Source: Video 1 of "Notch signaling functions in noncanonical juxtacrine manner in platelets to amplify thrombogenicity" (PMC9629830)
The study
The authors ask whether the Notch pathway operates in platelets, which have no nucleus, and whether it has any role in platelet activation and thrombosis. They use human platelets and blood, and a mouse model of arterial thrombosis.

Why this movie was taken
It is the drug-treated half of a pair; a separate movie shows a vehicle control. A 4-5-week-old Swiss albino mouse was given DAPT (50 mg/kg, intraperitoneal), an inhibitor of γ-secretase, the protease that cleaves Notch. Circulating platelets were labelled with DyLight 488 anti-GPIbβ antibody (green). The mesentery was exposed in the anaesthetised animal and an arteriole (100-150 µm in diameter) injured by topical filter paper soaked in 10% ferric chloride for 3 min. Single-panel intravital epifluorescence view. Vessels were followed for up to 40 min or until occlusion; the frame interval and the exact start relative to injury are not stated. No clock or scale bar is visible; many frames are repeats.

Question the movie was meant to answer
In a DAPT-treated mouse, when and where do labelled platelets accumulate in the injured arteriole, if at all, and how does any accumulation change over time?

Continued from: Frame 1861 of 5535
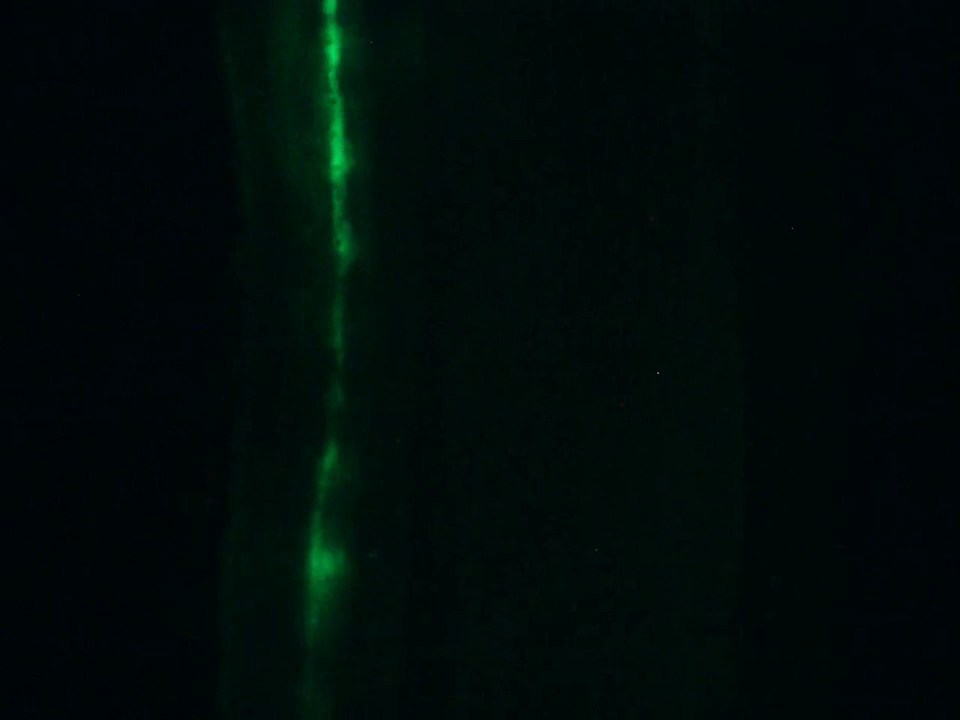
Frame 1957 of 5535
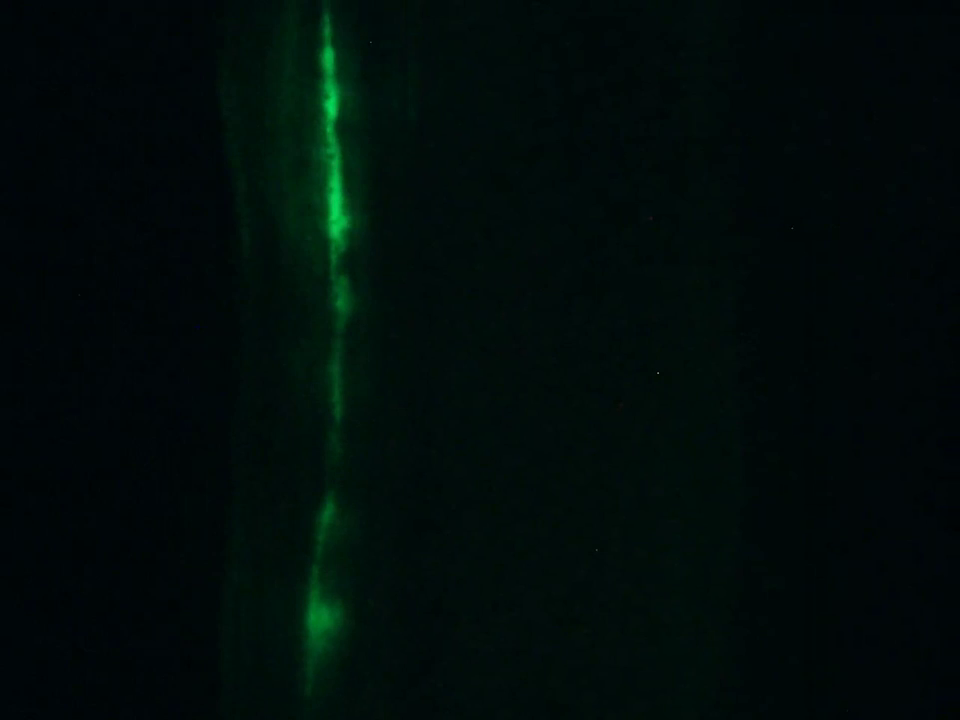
The platelet chain stays attached with no clear growth, while its joins remodel slightly. Midway through the interval, the GPIbβ-positive strand between the two upper bulges narrows in a single step into a thin neck, and the lower of these bulges dims. Both changes persist after the vessel later shifts. Loss of loosely held platelets or tightening of the clot by platelet actomyosin could produce this, but the sharpness of the strand also varies, so a small depth change is at least as likely. No detached mass is seen moving away.

The segment then moves lengthwise again, carrying clusters and outer contour together and re-exposing more of the upper strand. Even thin links survive this movement, which fits continued integrin-based attachment. The bulges still point toward the broad band, modestly supporting that side as lumen. Thrombus growth has probably slowed here, but the short interval and repeated frames prevent calling it a plateau or crediting DAPT.

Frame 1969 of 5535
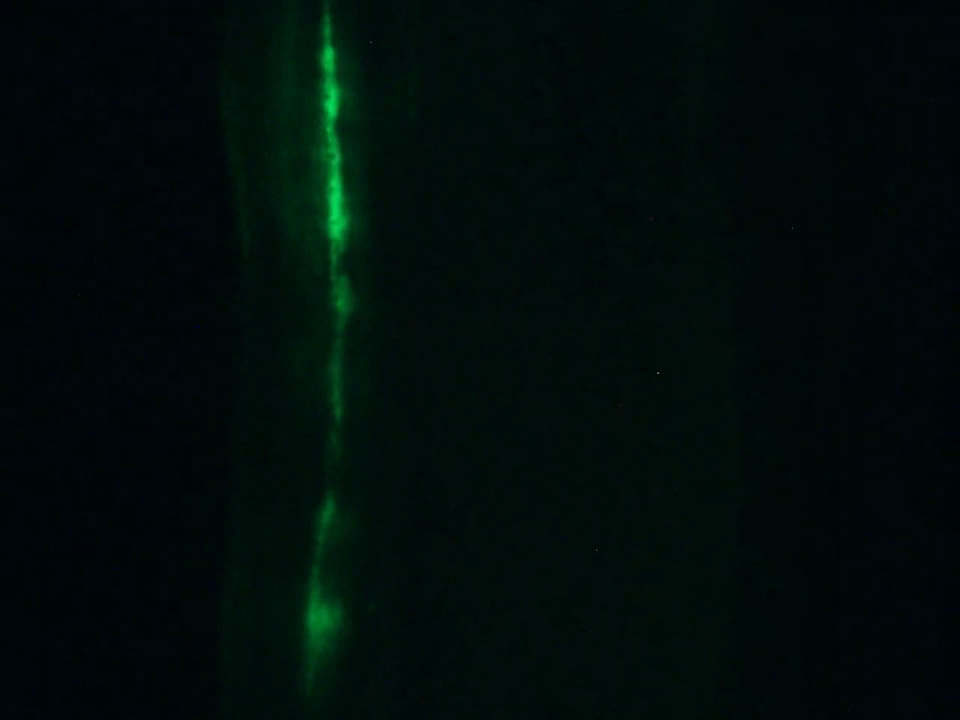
The platelet thrombi neither grow nor shed visibly over this short interval. Every cluster, the thin neck between the upper bulges and the tapering tail of the lower mass stay in place with the same outlines, and the segment no longer shifts lengthwise. The persistent neck shows that even this weak join is holding, though it does not reveal whether lost cells, clot tightening or viewing depth made it narrow.

Within the upper strand, the GPIbβ signal becomes slightly more grainy, with small dark pits along a mass of unchanged width. Real loosening or contraction should also alter the outline or spacing, so a slight focus change is the likelier cause. No new GPIbβ-positive site appears on the opposite side, and the broad band remains free of thrombus. With such a brief step, stability here is not evidence that growth has ended or that DAPT limits it.

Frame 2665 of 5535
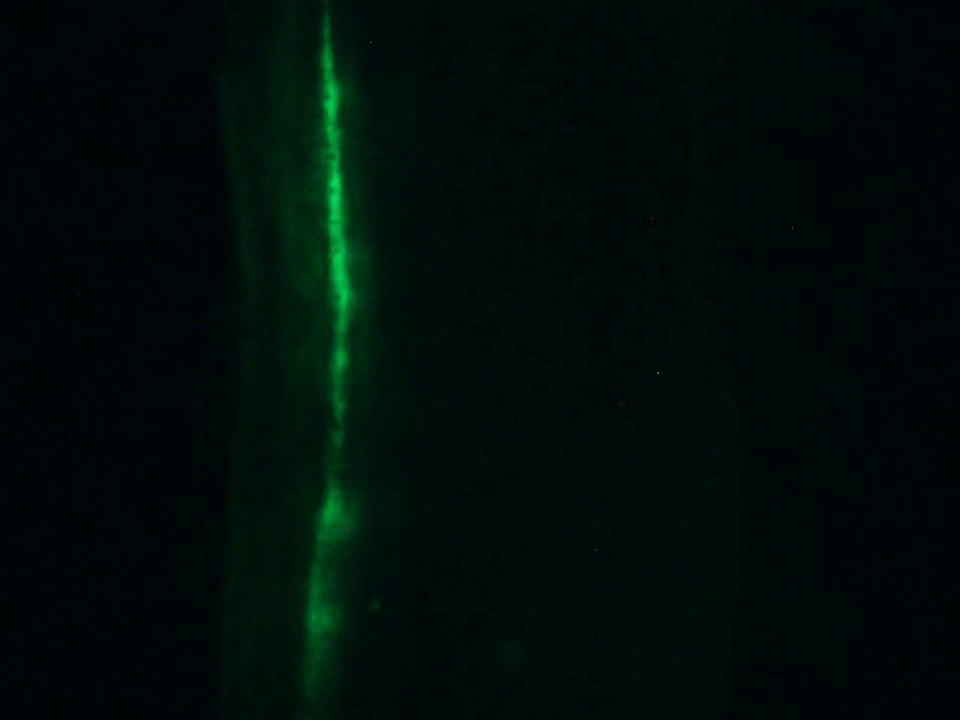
The platelet deposit is becoming more continuous along the same wall, so adhesion is still being remodelled under DAPT, without visible growth across the vessel. The thin neck between the upper bulges persists at first, then fills with GPIbβ signal about midway and stays filled. The weak beads below gradually brighten into a nearly unbroken strand. Around midway a bright swelling also travels along the upper rod, away from the lower mass, and flattens as it goes. Continued platelet capture in the gaps, and loosely held platelets dragged downstream into them, could both contribute, although changing depth also alters these joins; the neck's return argues against my earlier options of lasting loss or clot tightening.

The upper end of the lower mass brightens, falls back, then swells toward the broad band late in the interval, while the core below becomes slightly dimmer. This opposing change suggests local recruitment or redistribution of platelets, but the late swelling has not yet proved durable.

A faint round patch persists within the broad band, perhaps a small out-of-focus cluster on the curved wall. A compact speck beside the lower mass appears only at the end, so it could be attached or passing. Occlusion is not evident.

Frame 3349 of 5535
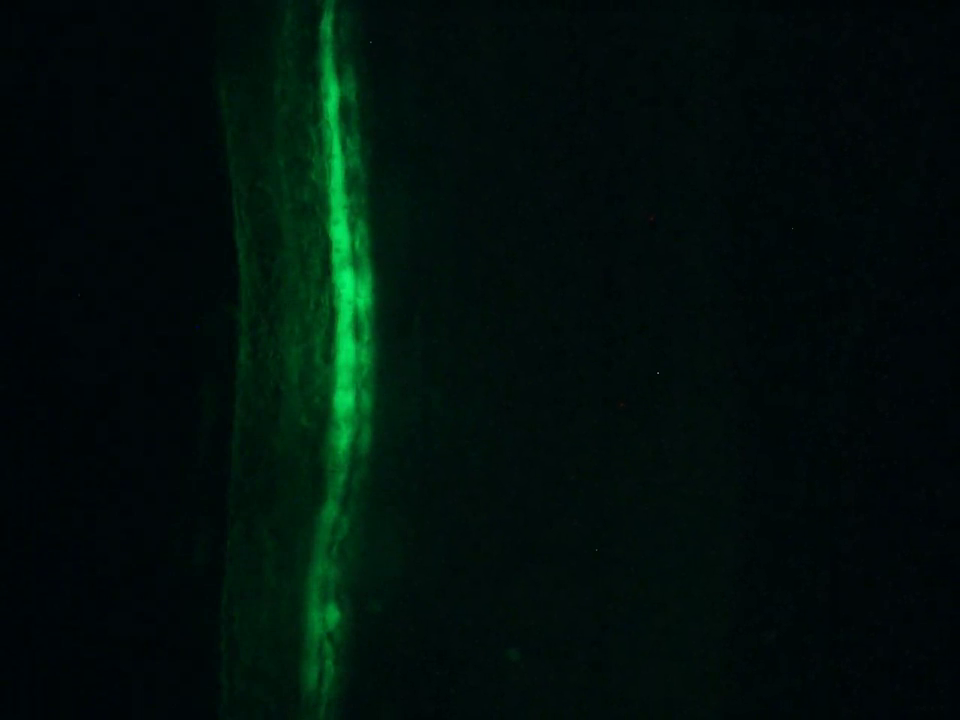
Platelets in the outer part of the wall deposit are travelling along the wall, all in one direction, while the deposit under DAPT thickens. GPIbβ-positive bulges form on the side facing the broad band and then slide from the lower mass toward the upper rod. One starts near the top of the lower mass and moves along roughly a third of the strip between the vessel's outer contours within about 100 frames, slowing as it settles; another slides along the upper rod and disappears beyond it. The strand beneath and the wall outside stay put, and its weak middle fills in and brightens. This suggests a firmly held base, probably αIIbβ3–fibrinogen and fibrin, under loosely bound platelets that blood drags downstream, so flow is probably still running. Bulges brightening one after another could look similar, but would not so consistently keep one direction. The swelling at the top of the lower mass was not durable: it disappears early, then a longer swelling forms and largely goes.

The last step is largely a depth change. It resolves a second, broken row of platelets beside the strand and a sharp fibrous mesh outside it, so the abrupt widening is not all growth. The mesh looks like vessel wall or adventitia, making the broad band more likely the lumen than a companion venule, as I had suggested. That band remains largely free of thrombus. The speck beside the lower mass stayed put while fading, so it was attached.

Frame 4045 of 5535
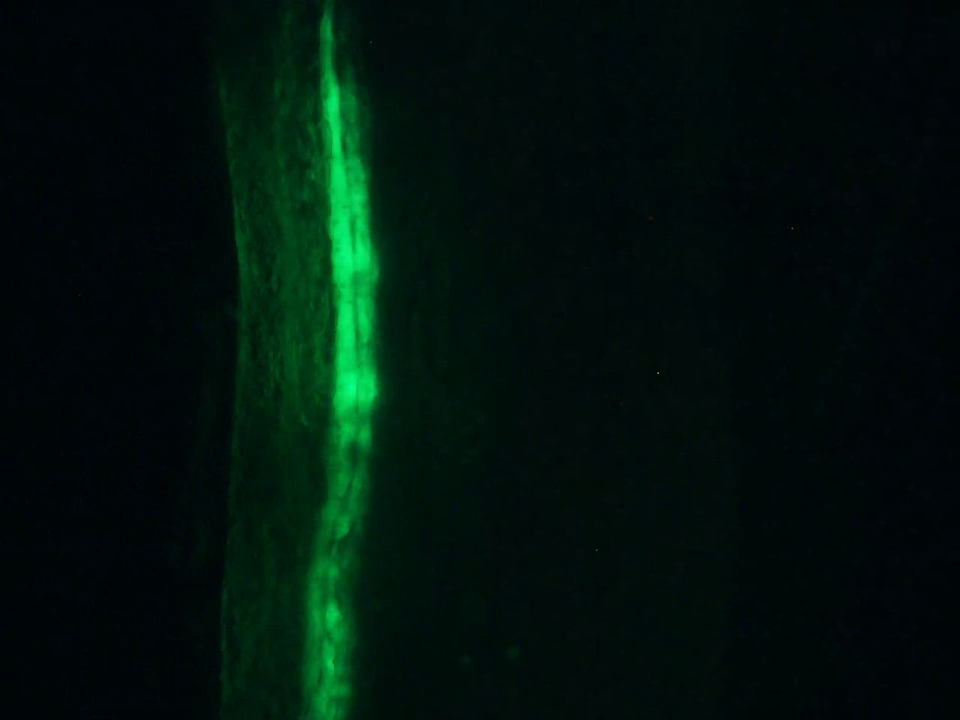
Platelets are now building a denser wall thrombus despite DAPT: although its outer layer still slides along the wall, more is being kept than lost. The GPIbβ-positive second row first thins to a few bulges, then refills in the middle and extends along the wall, ending as a nearly continuous strip beside the original strand with well over half as much signal again as at the start. The fibrous mesh stays sharp throughout, so refocusing is unlikely to explain most of this gain.

Activated platelets in the base probably recruit new ones through ADP and thromboxane, with thrombin and fibrin helping to hold them, though none is labelled. Individual bulges, including the brightest one late on, keep moving toward the upper end of the strand while the mesh outside stays still, which fits loosely bound platelets being pushed downstream and joining the row farther on. A thin dark seam still separates the rows.

A second faint specks joins the first in the lower broad band and both stay put, so they are probably small adherent clusters. The rest of the band remains free of thrombus, and the sliding suggests blood still flows, so occlusion is not evident.

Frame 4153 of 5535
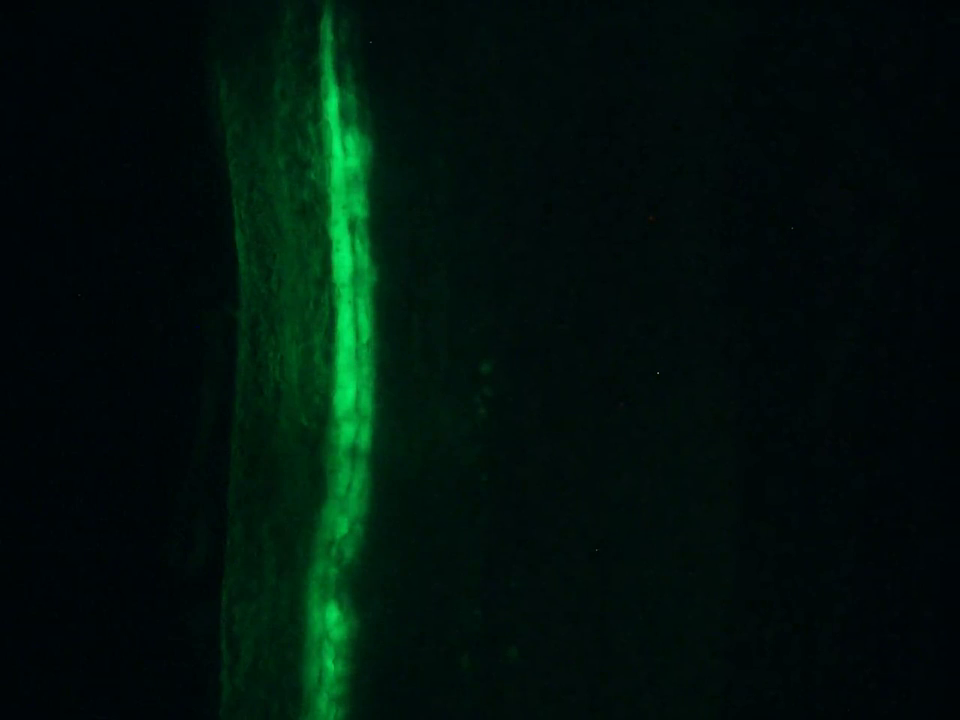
Platelets in the outer row of the thrombus keep being moved along the wall, now with a modest net loss rather than thickening. The brightest GPIbβ-positive bulge slides a short way toward the upper end of the strand and flattens early, and the stretch above it dims more gradually, while a long bulge ends up near the row's upper end. The base stays anchored and the fibrous mesh stays equally sharp, so focus probably does not explain these opposing changes. Flow may drag loosely bound platelets along the wall as others join, although no fragment is seen leaving into the blood.

A short row of faint specks also appears within the broad band and brightens in place, roughly parallel to the strand, while the two older specks persist. Platelets are therefore probably starting to adhere at another site under DAPT, perhaps on the curved wall facing the viewer. The band is otherwise free of thrombus, and occlusion is not evident.

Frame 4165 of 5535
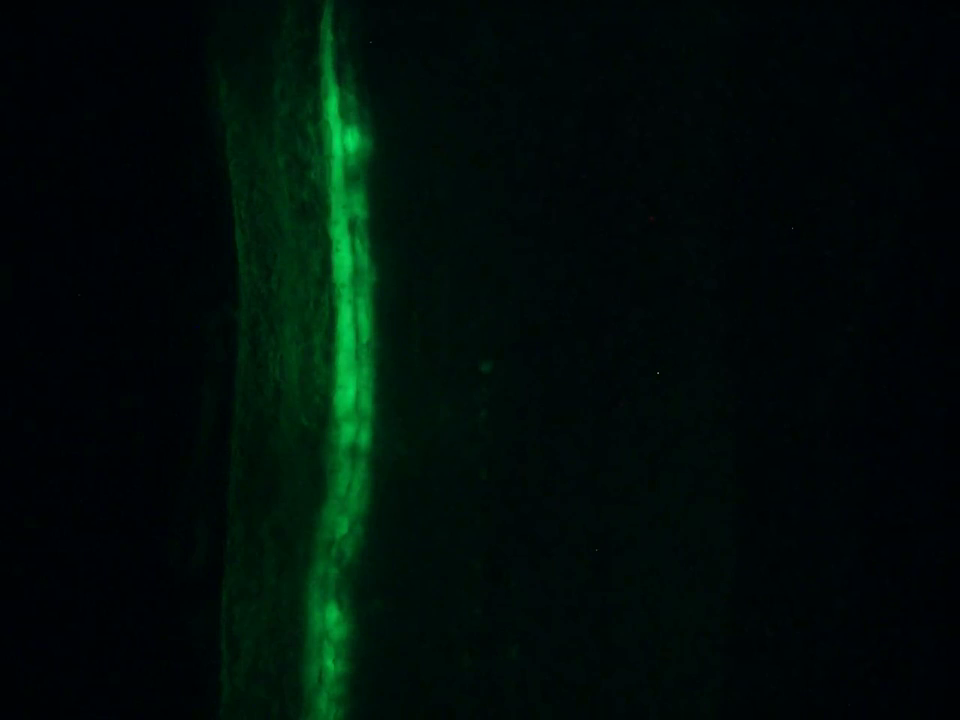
The thrombus base stays anchored and gains nothing, while platelets in the upper outer row are either lost or shifted. In one quick early step, the long GPIbβ-positive bulge there shrinks to a compact knob with a darker gap below it, and the gap stays open. Flow stripping loosely held platelets, while a better-bonded clump remains, would fit the turnover described before, though no fragment is seen leaving. The whole picture dims by about a fifth in the same step, tissue outside the vessel included, while the fibrous mesh keeps its sharpness. A changed camera or lamp setting, not depth, therefore lowers the signal everywhere, but it cannot open a gap beside a knob that stays bright.

The specks within the broad band dim with this step, yet most are still there. The top one of the short row keeps its full signal despite the dimming, so it is probably still gaining platelets; two of its neighbours fade by more than the step explains, and the lower two older specks are faint but in place. Adhesion at this second site is thus holding at its strongest point and failing at weaker ones. The rest of the band stays free of thrombus, with no sign of occlusion.

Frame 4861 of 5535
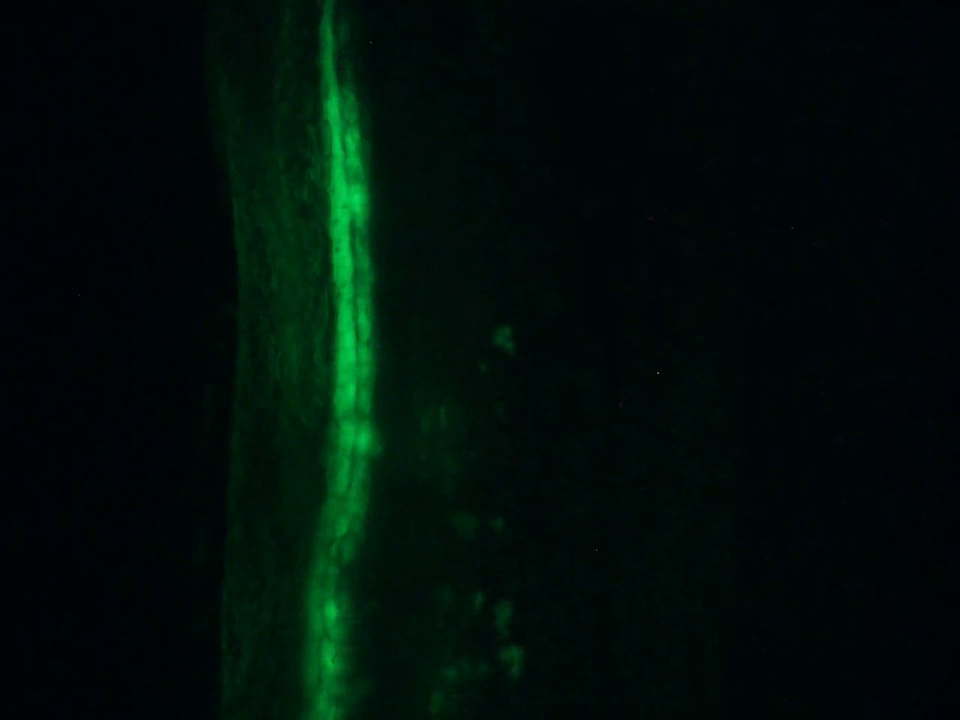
Platelets are now settling at a second group of sites within the broad band, so new adhesion continues under DAPT late in the movie. For the first third the band holds little more than the old faint speck. GPIbβ-positive clusters then appear in its lower half, more join them, and a site beside the old speck enlarges into a small lobed mass. Several keep their positions as they grow, so these are attached deposits rather than passing cells. The old speck stays dim and the fibrous mesh does not sharpen, arguing against refocusing.

The scatter suggests separate patches of damaged endothelium on the curved wall, each recruiting platelets through ADP and thromboxane, though platelet-coated leukocytes could look similar. Along the original strand, the upper knob spreads and shifts farther along the wall before vanishing early, as expected if flow carried it off. Other bulges keep creeping in that same direction, and one lower down swells in place and then shrinks, so the outer layer still turns over on a firm base. This steady drift suggests that blood is still flowing. The islands remain small and separate, with no evident occlusion.

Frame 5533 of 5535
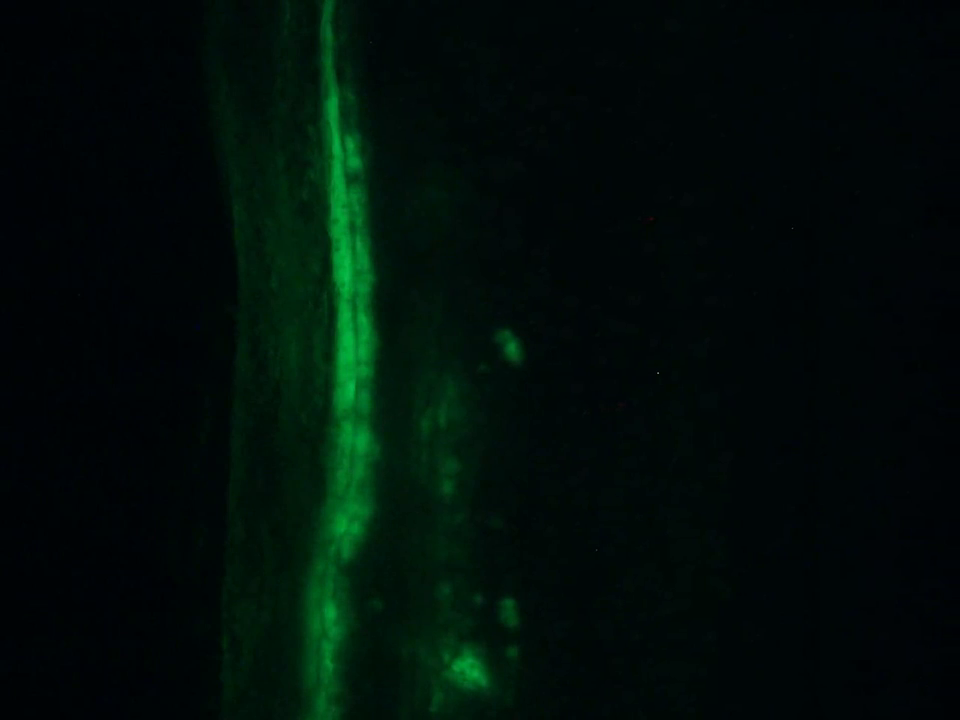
Platelets are still building new thrombus in the broad band as the movie ends, so under DAPT the main growth has moved away from the first strand. The island beside the old speck enlarges early and puts out a brief side projection, then settles into a compact oval that holds its place. Tighter packing by αIIbβ3 bridges and platelet contraction could explain this. Low in the band, scattered GPIbβ-positive clusters give way to one growing mass, now the brightest island, whose signal roughly triples through continued capture and perhaps merging. A faint streaked group midway also extends along the vessel, while a few small clusters between disappear, so weak adhesion still fails.

The original strand gains nothing overall: its upper outer row thins into separate beads, while a bulge lower down appears and partly persists. Its base stays anchored and dims slightly, so brighter illumination cannot explain the island growth. Bulges in its outer row still drift slowly toward the upper end of the strand, in the direction they have taken since they first formed, so blood is probably still moving past it.

No evident occlusion is reached. DAPT has not abolished adhesion or thrombus growth here; whether it delayed or limited them requires the vehicle control.

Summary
Oxidative injury by ferric chloride exposes an adhesive vessel wall. In this model, platelets are known to attach through GPIb and von Willebrand factor, then recruit others through ADP, thromboxane, thrombin and αIIbβ3–fibrinogen bridges. Only GPIbβ is labelled here, so the movie shows where platelets gather, not which signals act. Elapsed time is unknown, so frame numbers stand in for it. The pale patch against the vessel is probably the ferric chloride filter paper; its disappearance near frame 251 marks the end of exposure.

Up to about frame 745, the DAPT-treated vessel holds only small clusters that come and go. By frame 1117 separate clusters line one wall, and by 1669 they have grown into sizeable thrombi. These survive lengthwise vessel movements at 1729–1957, which fits firm anchorage. By 3349 the deposit is a nearly continuous strand with a second row beside it, though refocusing accounts for part of that step. The second row refills by 4045 while focus stays steady. From about 2340 onward, bulges in the outer layer slide along the wall in one direction over a stable base, so blood is probably still flowing. From about 4400 to 5533 new islands grow within the broad band, probably on the curved wall. No occlusion is evident.

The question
The movie answers this partly. Platelets do accumulate under DAPT: transient specks come first (frames 265–745), then a chain along one wall (1117), enlarged thrombi (1669), a thickened double row (3349–4045) and late separate islands in the broad band (4861–5533). Growth is local and uneven, with loss and regrowth in the outer layer, and much of the broad band stays free of thrombus at the end.

In the vehicle movie the paper goes at almost the same frame (about 241). Lasting wall clusters there reach the size seen here at about frame 1200 by about frame 600, which would fit slower build-up under DAPT. This compares one animal with one animal and assumes equal frame rates. Later amounts cannot be compared, because brightness settings change in steps in both movies (here near 1681 and 4161).

Onset in minutes cannot be given, because the frame interval is unknown. Focus changes and single-plane epifluorescence prevent measuring volume, and flow is inferred from sliding platelets, not seen. Whether DAPT delayed or limited thrombosis needs more animals.

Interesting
1. The thrombus has a stable base and an outer layer that slides one way along the wall (about 2340–5533), fast at times and then slowing. This could reflect a strongly activated, thrombin-rich core under a weakly activated shell that behaves almost like a fluid, as described in laser injuries (PMC13004377). I am confident of the direction, moderately confident that flow drives it, and unsure of the cause of the weak binding. Labelling P-selectin and fibrin, with confocal stacks and tracer beads for flow, would test it. Whether DAPT weakens the shell needs the same measurement in controls.

2. Islands grow late in the broad band while the first strand gains nothing overall (4400–5533). Endothelial damage may mature at different rates, or altered flow may expose new sites. The vehicle movie also grows late islands away from its first strand, so DAPT need not be the cause. I am fairly sure the islands are attached, but unsure where on the wall. Depth imaging with endothelial and leukocyte markers would locate them and exclude platelet-coated leukocytes.

3. Several separate clusters start along one margin, the side where the filter paper lay, and later join (1117–3349). This wall may simply have received more ferric chloride, with patchy damage within it. Confidence is moderate for the paper's side mattering, since the vehicle movie shows the same, and lower for patchiness, because focus changed the apparent gaps. Mapping endothelial loss and von Willebrand factor before growth, and moving the paper to the other side, would separate these.

